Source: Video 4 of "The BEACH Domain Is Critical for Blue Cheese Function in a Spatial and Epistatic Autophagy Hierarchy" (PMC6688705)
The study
The authors examine how Bchs, the fly homologue of the human autophagy adaptor ALFY, relates to autophagy and neuron survival, using bchs mutants, drugs and cultured neurons.

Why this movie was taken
It is one of a set of live recordings under different autophagy conditions. Living primary neurons from third-instar larval brains express, via elav-Gal4, GFP-bchs-1 (green, the longest Bchs isoform) and RFP-Atg5 (red, a marker of early autophagic compartments). Here the cells were transfected with a plasmid encoding huntingtin with an expanded polyglutamine tract (128Q), which is prone to aggregate. Single panel, merged channels, single focal plane, deconvolved; one image about every 10 min, with printed clock from 0 to about 2 h 20 min. Scale bar 10 (unit not printed, presumably µm).

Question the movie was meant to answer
Where are the green and red signals in these neurons relative to each other, and does this change over time?

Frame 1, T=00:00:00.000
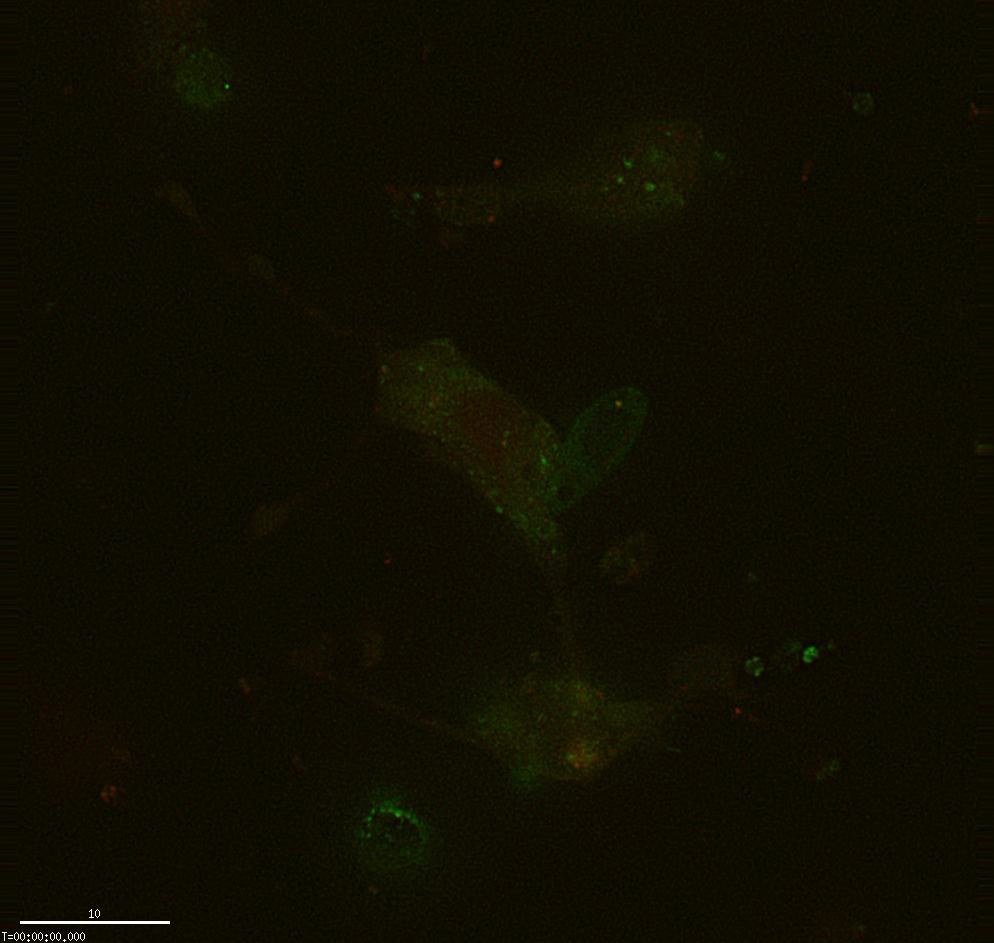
These are living larval brain neurons that make two tagged autophagy proteins. Atg5 works in the conjugation machinery that lipidates Atg8, and it sits on forming autophagosome membranes before leaving as they close. Bchs is a very large BEACH-domain protein; its human homologue ALFY links aggregated protein to that machinery. Polyglutamine huntingtin should supply such cargo, and the test is whether Bchs and Atg5 gather at the same places. The huntingtin itself carries no visible label here, so neither aggregates nor which cells took up the plasmid can be identified.

At the start, the two proteins are mostly apart. In the central neuron, Bchs is spread through the cytoplasm with fine puncta, while a central zone poor in Bchs keeps diffuse Atg5; this is probably the nucleus, from which so large a protein would be excluded. The neuron above holds several larger Bchs puncta with little Atg5. Overlap is local: one spot in the small oval cell beside the central neuron, and a patch in the soma of the lower, neurite-bearing neuron, perhaps a cluster of early autophagic structures. A rounded cell below has Bchs puncta around a dark interior, either a nucleus or a large vacuole. Signal is weak, so faint Atg5 could be missed.

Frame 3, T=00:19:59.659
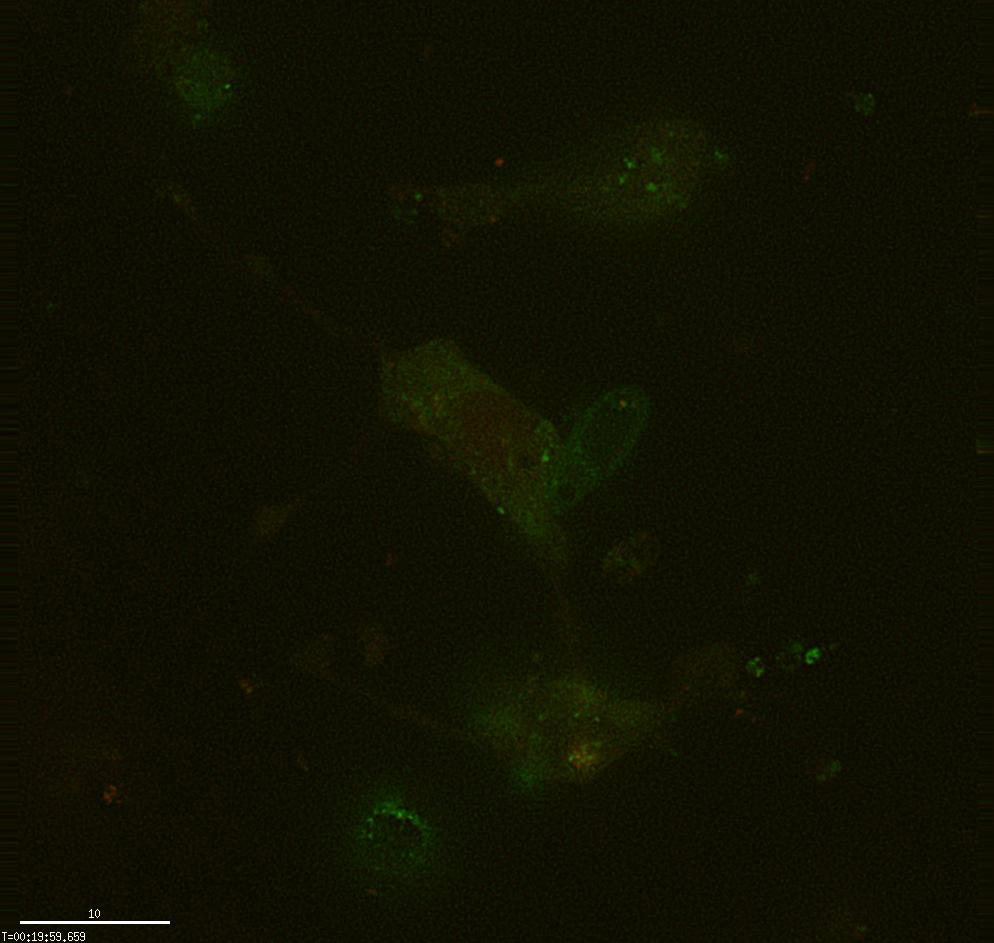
The two proteins keep their arrangement over these 20 minutes: Bchs and Atg5 still meet only locally. The mixed patch in the lower neuron's soma persists in the same place and now looks grainier, some grains richer in Bchs and others in Atg5. The two signals match each other grain for grain about as well as they did at the start, so the proteins may share structures or occupy neighbouring ones; this recording cannot separate the two at that scale, and the finer grain may reflect a slight focus shift. In mouse neurons, Atg5 stays on a normally forming autophagosome for only about 100 seconds [PMC6634969]. A patch this lasting therefore suggests a site of repeated formation or a stalled cluster, perhaps around aggregated cargo, though lysosomal autofluorescence could look similar.

The larger Bchs puncta in the upper neuron barely move and gain no clear Atg5, so they are probably anchored or slow-moving compartments outside early autophagy. The mixed spot in the oval cell also persists. In the central neuron, the fine puncta rearrange too much between images to follow individually, while the Bchs-poor zone holds its place, supporting a nucleus.

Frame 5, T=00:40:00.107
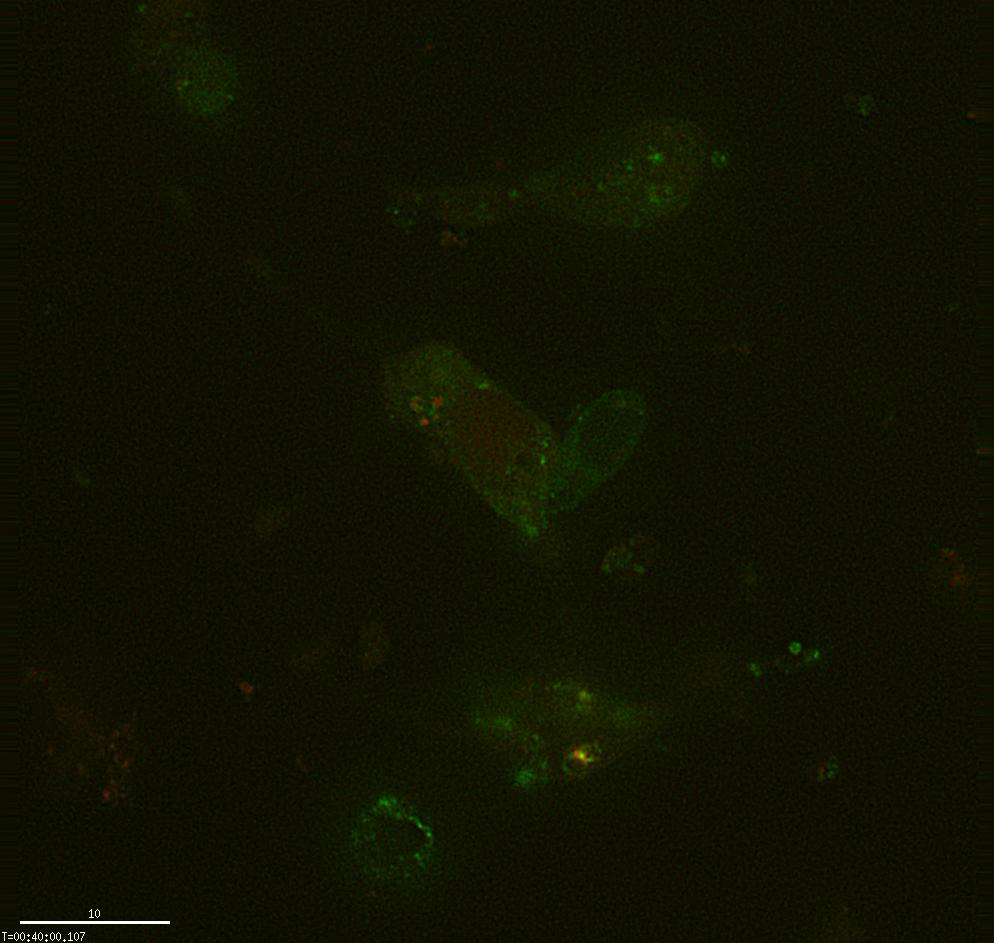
The central neuron now shows discrete Atg5 structures: a small cluster of Atg5 puncta sits in the cytoplasm beside the nucleus, with Bchs puncta between them but mostly not on them. In the lower neuron, the mixed patch resolves into a compact spot where both proteins truly overlap, bordered by ring-like profiles about 1 µm across, and a second, weaker mixed spot appears nearby. The rings suggest vesicles, perhaps autophagosomes or endolysosomes, with Bchs on or near their membranes. This weakens the earlier idea that the proteins only occupy neighbouring structures here.

Whether these structures newly formed is uncertain. They all appear by 30 minutes, just as the neurites fade from view and the rounded cell's Bchs rim becomes more complete, so a focus shift may have revealed them. From 30 to 40 minutes they hardly change, again favouring lasting compartments over brief Atg5 recruitment. The oval cell's mixed spot has faded, through focus or real loss.

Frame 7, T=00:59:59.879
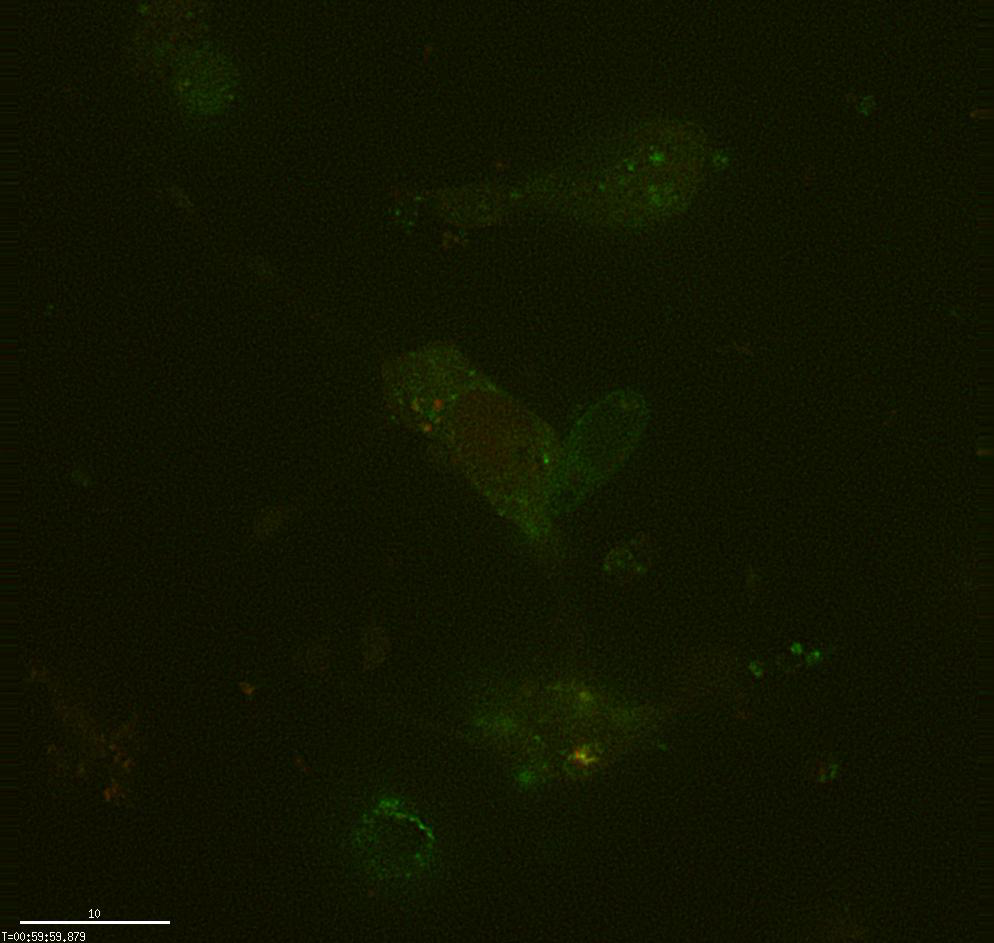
Bchs and Atg5 keep the same relationship through the first hour: overlapping at a compact site in the lower neuron, mostly adjacent in the central one. The lower neuron's mixed spot has now lasted at least 30 minutes without dispersing, so it behaves more like a held cluster, or a site where Atg5 keeps being replaced, than one autophagosome forming and closing. Images 10 minutes apart cannot separate these, because exchange within a stable spot would be invisible. Its neighbouring rings are less distinct now, but a small tilt or focus change could do that, so it is not evidence of fusion or degradation.

In the central neuron, the Atg5 puncta stay clustered beside the nucleus; the lowest has moved about half a micrometre since 40 minutes and looks more mixed with Bchs, too small a change to call recruitment. The oval cell's mixed spot stays as faint as at 40 minutes, about a third or less of its early brightness, but it keeps its position and is not lost. Unchanged faintness cannot separate focus from partial loss.

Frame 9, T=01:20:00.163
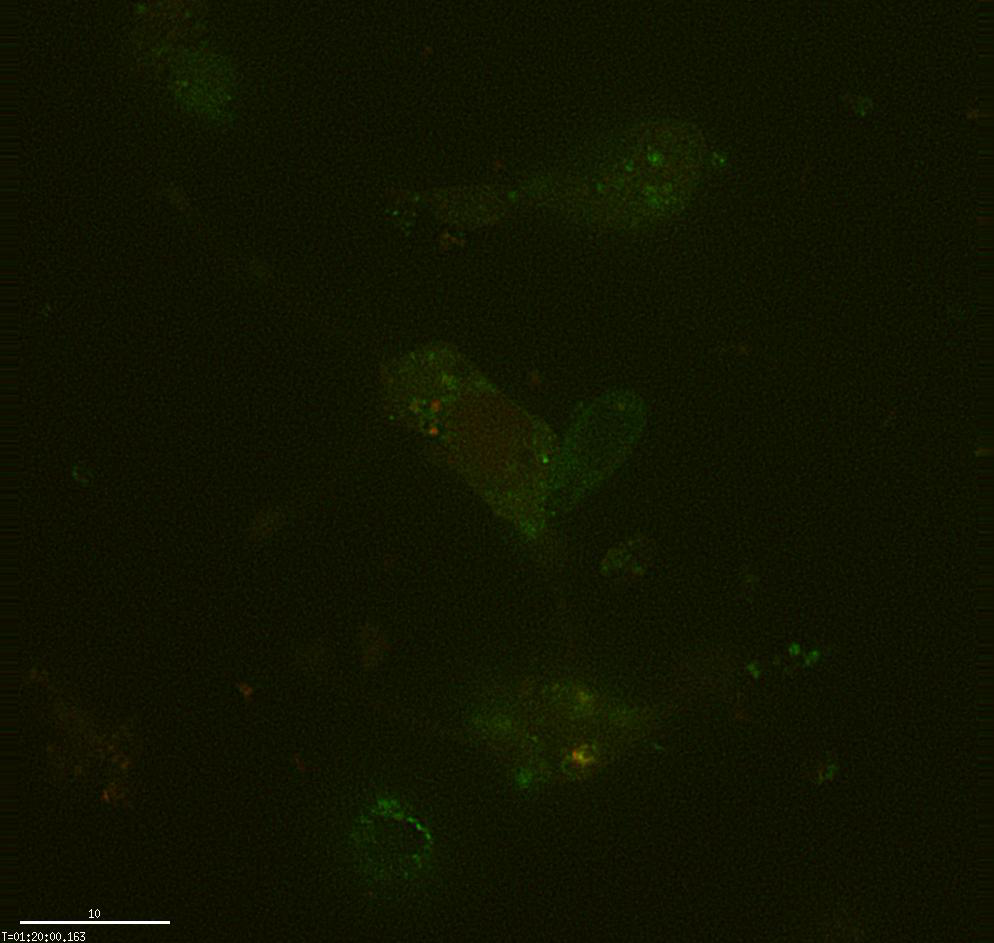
Bchs and Atg5 keep the same local overlap in the lower neuron, whose mixed spot has now lasted at least 50 minutes. Known Atg5 dwell times are minutes, so this is unlikely to be one autophagosome forming normally; a stalled cluster or a site of continual Atg5 exchange fits better. A Bchs-lined ring about 1 µm across is distinct again beside the spot, so its fading at one hour was probably focus, not fusion or degradation. Atg5 is concentrated in the spot rather than around the ring, which could be an endolysosome or vesicle docked against the cluster.

In the central neuron, the Atg5 puncta stay grouped beside the nucleus with Bchs between them. The lowest again looks mostly Atg5, so its apparent mixing was not lasting recruitment. The oval cell's mixed spot brightens again in its old place, so its long faintness was probably focus rather than Atg5 leaving. One Bchs punctum stays at the border with the oval cell, while a second appears there only at 70 minutes, so small Bchs structures move or leave focus faster than this sampling can follow.

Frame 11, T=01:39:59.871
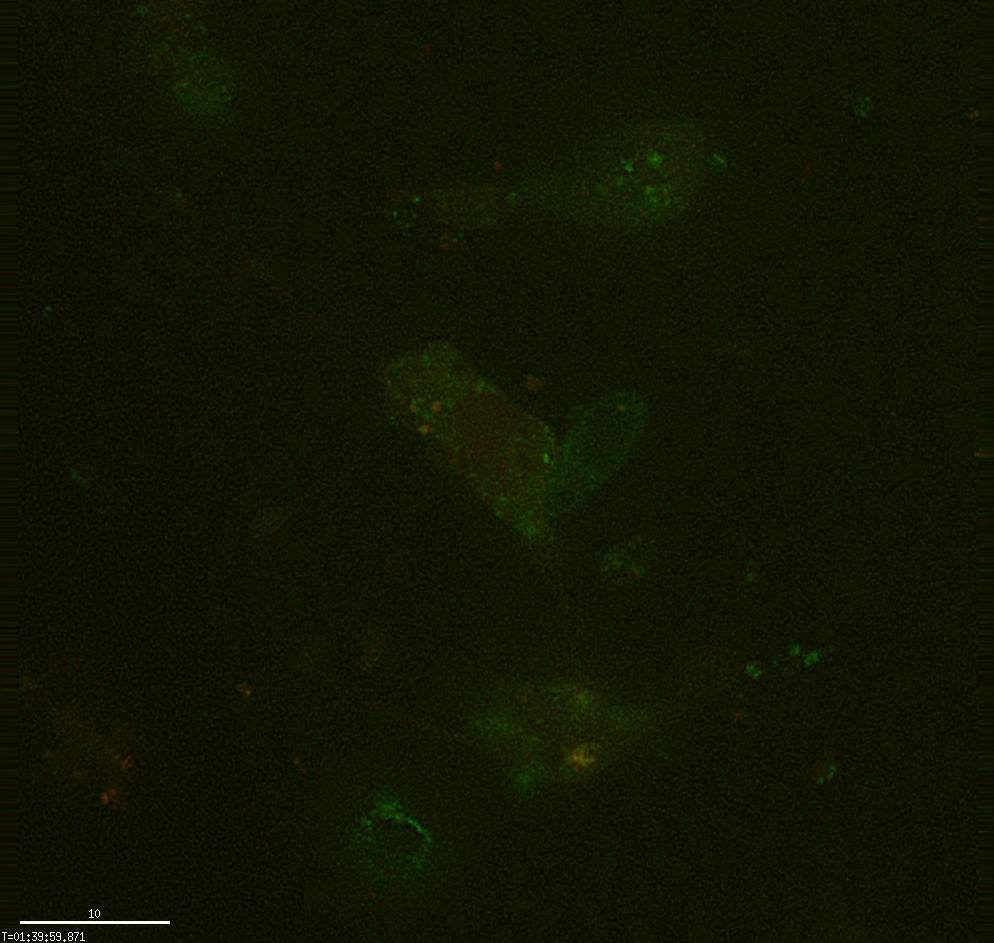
Bchs and Atg5 keep their local association: the lower neuron's mixed spot has now lasted at least 70 minutes, again favouring a held or continually renewed assembly over one normal autophagosome. Both proteins dim there together, each by about a quarter since 80 minutes, and their proportion does not change, so Atg5 is not leaving ahead of Bchs. The neighbouring ring becomes indistinct. Diffuse Atg5 signal in the central neuron's Bchs-poor zone falls by only about 5%, too little for bleaching to explain the spot, while the oval cell's mixed spot brightens. A focus shift is therefore the simpler reading, and autophagosome maturation cannot be inferred.

In the central neuron, the Atg5 puncta also dim, and the lowest shifts by roughly half a micrometre but stays with its group, as if confined or tethered beside the nucleus. The upper neuron's larger Bchs puncta hold their places without clear Atg5. To the left of the rounded cell, a dim cell with mainly Atg5-channel signal swings about 20° around two nearly fixed grains at 90 minutes and is back at 100. Such a reversible pivot suggests a cell held at one end that sways, rather than one reshaping itself.

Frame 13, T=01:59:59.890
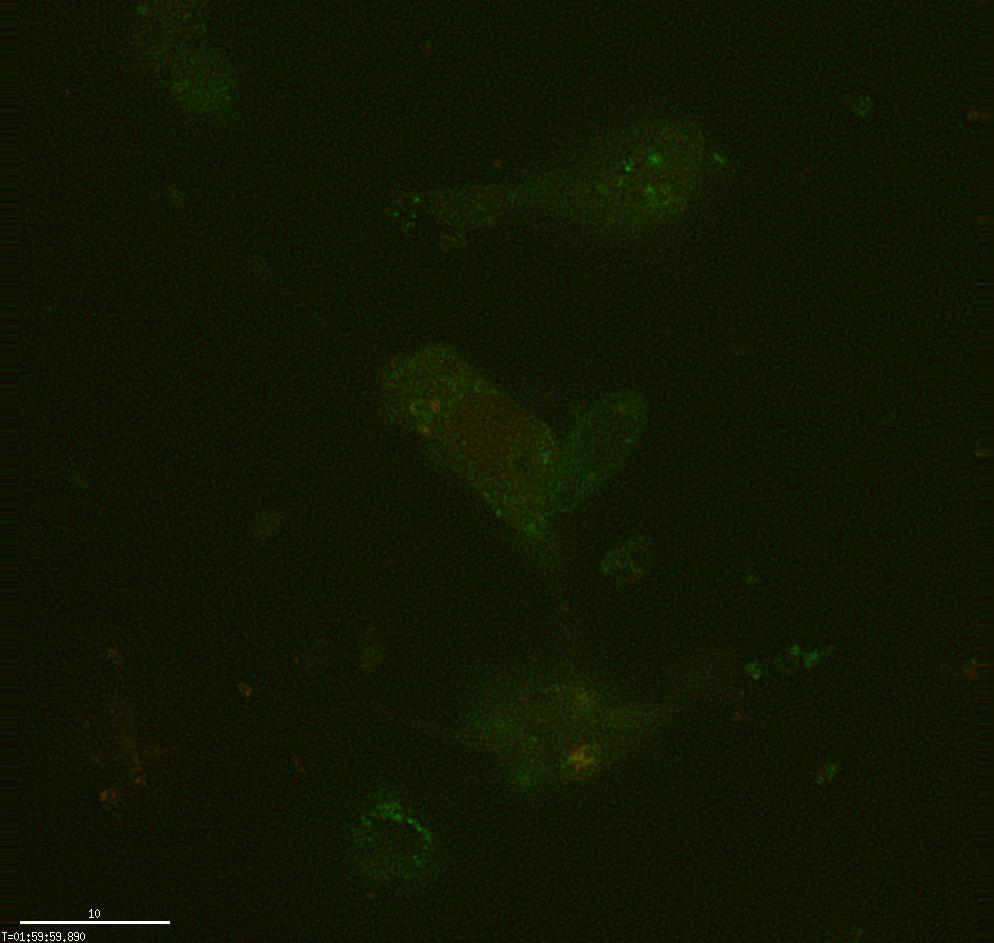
Bchs and Atg5 still share the lower neuron's compact spot, now at least 90 minutes old. Its brightness and the proportion of the two proteins are the same as at 100 minutes, so neither is leaving the other behind; this supports a held or continually renewed assembly. In the rounded cell, the Bchs line looks more beaded again, so its earlier continuity was probably blur rather than a membrane becoming newly coated. The central neuron keeps its Atg5 group beside the nucleus, though the lowest punctum is fainter. The Bchs punctum at the oval cell's border dims at 2 hours but keeps its place, so it has not moved away; focus or partial dispersal could explain the dimming.

The clearest change is in the dim cell to the left of the rounded one, which has Atg5-channel signal but little Bchs. Its whole body turns by about 32° between 100 and 110 minutes and then holds, while the two grains at its lower end stay almost still. Its tip, side extension and grains keep their arrangement as they turn, so the cell pivots on its lower end rather than narrowing or growing an extension. It may be a loosely attached glial cell or phagocyte swaying in the medium, or one moving its free end. Since elav-Gal4 should drive both proteins, its signal may be autofluorescence rather than Atg5.

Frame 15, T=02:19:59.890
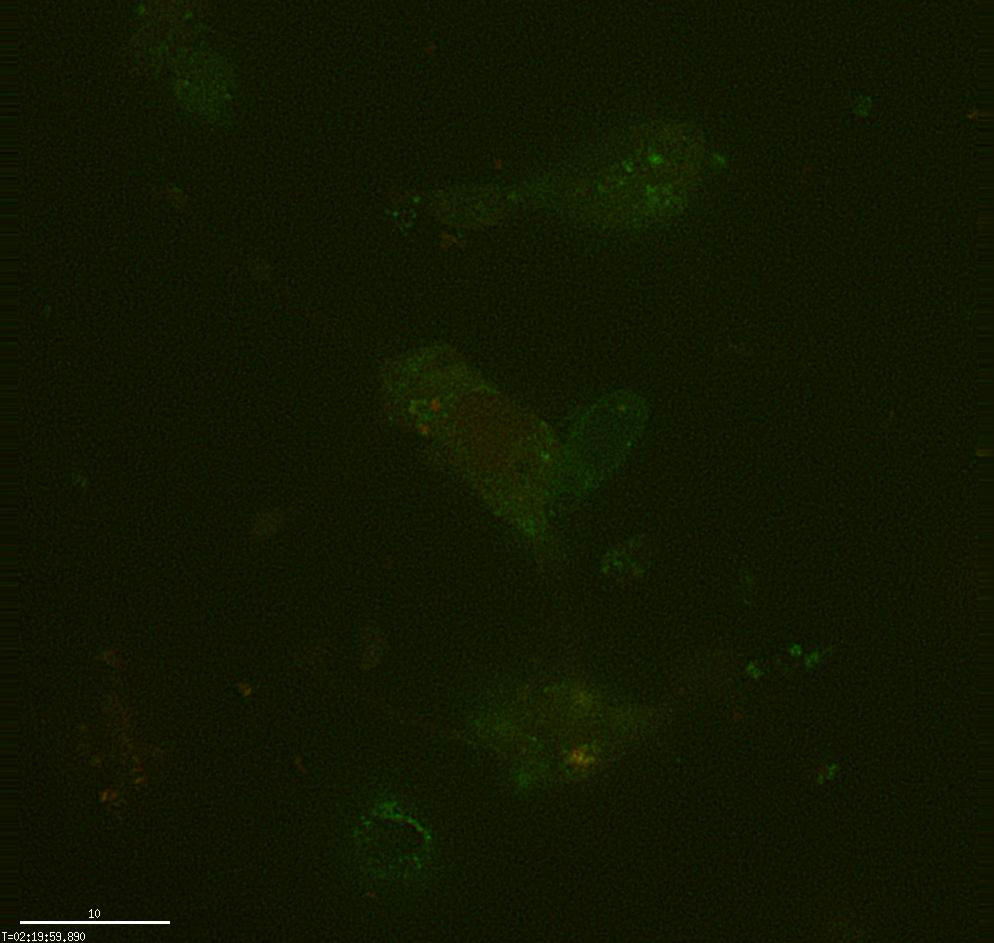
Bchs and Atg5 end the recording as they began, mostly apart and meeting at a few lasting sites. The lower neuron's mixed spot has now held for at least 110 minutes, and it stands where the mixed patch lay at the start, still best explained by a stalled or continually renewed assembly. It brightens slightly and its proportions barely change. Aggregated huntingtin might anchor it, but the cargo is unlabelled and there is no untransfected comparison here.

In the central neuron, the Atg5 puncta remain beside the nucleus, with Bchs next to them in a small, partly ring-shaped profile, perhaps a vesicle. The Bchs punctum at the oval cell's border remains in place, somewhat dimmer than at 110 minutes, which suggests an anchored compartment. Bchs clumps in line with the lower neuron's process stay put without clear Atg5, suggesting parked compartments rather than active transport. In the rounded cell, Bchs again looks like a line, so its bead-to-line switching is not a progressive change. The dim cell keeps the orientation it took up at 110 minutes, with no further turn.

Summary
These cultured neurons carry two tagged autophagy proteins: Atg5, which acts on forming autophagosomes, and Bchs, whose human homologue links aggregated protein to the same machinery. Throughout the recording, most Bchs lies apart from Atg5, as fine cytoplasmic puncta and, in the upper neuron, larger and nearly stationary ones. One Bchs punctum at the oval cell's border also holds its place throughout.

They meet mainly in the lower neuron's soma. A mixed patch there at time 0 sharpens by 30–40 min into a compact shared spot beside Bchs-lined rings about 1 µm across, then becomes dimmer and more diffuse from about 80 min, but it stays in place to 2 h 20 min. Both proteins brighten and dim together there. In mouse neurons, Atg5 stays on a normally forming autophagosome for about 100 seconds [PMC6634969], so this is probably a stalled or continually renewed assembly, although lysosomal autofluorescence remains possible.

In the central neuron, Atg5 puncta are distinct beside the nucleus from about 30 min and stay grouped there, with Bchs mostly between them. As they appear, the oval cell's mixed spot and an Atg5-channel dot beside the upper neuron fade sharply, and both partly recover after about 80 min. A focus shift that then partly reversed explains this best, so the puncta were not clearly seen to form. Bleaching is modest: diffuse Atg5 signal in the central neuron falls by about a fifth over the recording.

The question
The movie answers this partly. Bchs and Atg5 are mostly separate, neighbouring in the central neuron's perinuclear group, and overlapping at a few sites, chiefly the lower neuron's spot and the oval cell's small spot. The frames at 40 min and 1 h 20 min show this best; comparing 0 with 2 h 20 min shows that the overall arrangement persists. No sustained recruitment of either protein to the other is visible.

Ten-minute sampling in a single plane would miss brief encounters. Overlap at this resolution does not prove a shared membrane, and video compression blends the two signals at the finest scale. Two companion recordings, whose treatments are not confirmed here, also show Atg5 puncta beside nuclei that last about three hours, so persistence alone is not a mark of polyglutamine. Without visible huntingtin or a matched control, its effect cannot be judged.

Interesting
1. The lower neuron holds Bchs and Atg5 together for the whole recording, beside ring-like vesicles. This could be a stalled autophagy site on aggregated cargo, or an autofluorescent lysosome. Persistence is fairly certain, its meaning is not. Photobleaching recovery of each tag, labelled huntingtin, Atg8 and lysosome markers, and untagged cells would test it.

2. The central neuron keeps diffuse Atg5-channel signal in its Bchs-poor zone at every time shown. If this is the nucleus, Atg5 or a cleaved tag may enter it while Bchs is excluded. I am moderately sure of the pattern, less of the cause. A DNA dye, endogenous Atg5 staining and a blot for free RFP would help.

3. The dim cell beside the rounded one pivots about two nearly fixed grains: about 20° at 90 min, back at 100 min, then about 32° by 110 min, where it stays. Its parts keep their arrangement, so it turns rather than reshapes, perhaps a loosely attached glial cell or phagocyte with autofluorescent granules. The turning is fairly certain; the identity and the cause, passive or active, are not. Faster imaging, Repo and phagocyte markers, and imaging without RFP-Atg5 would help.

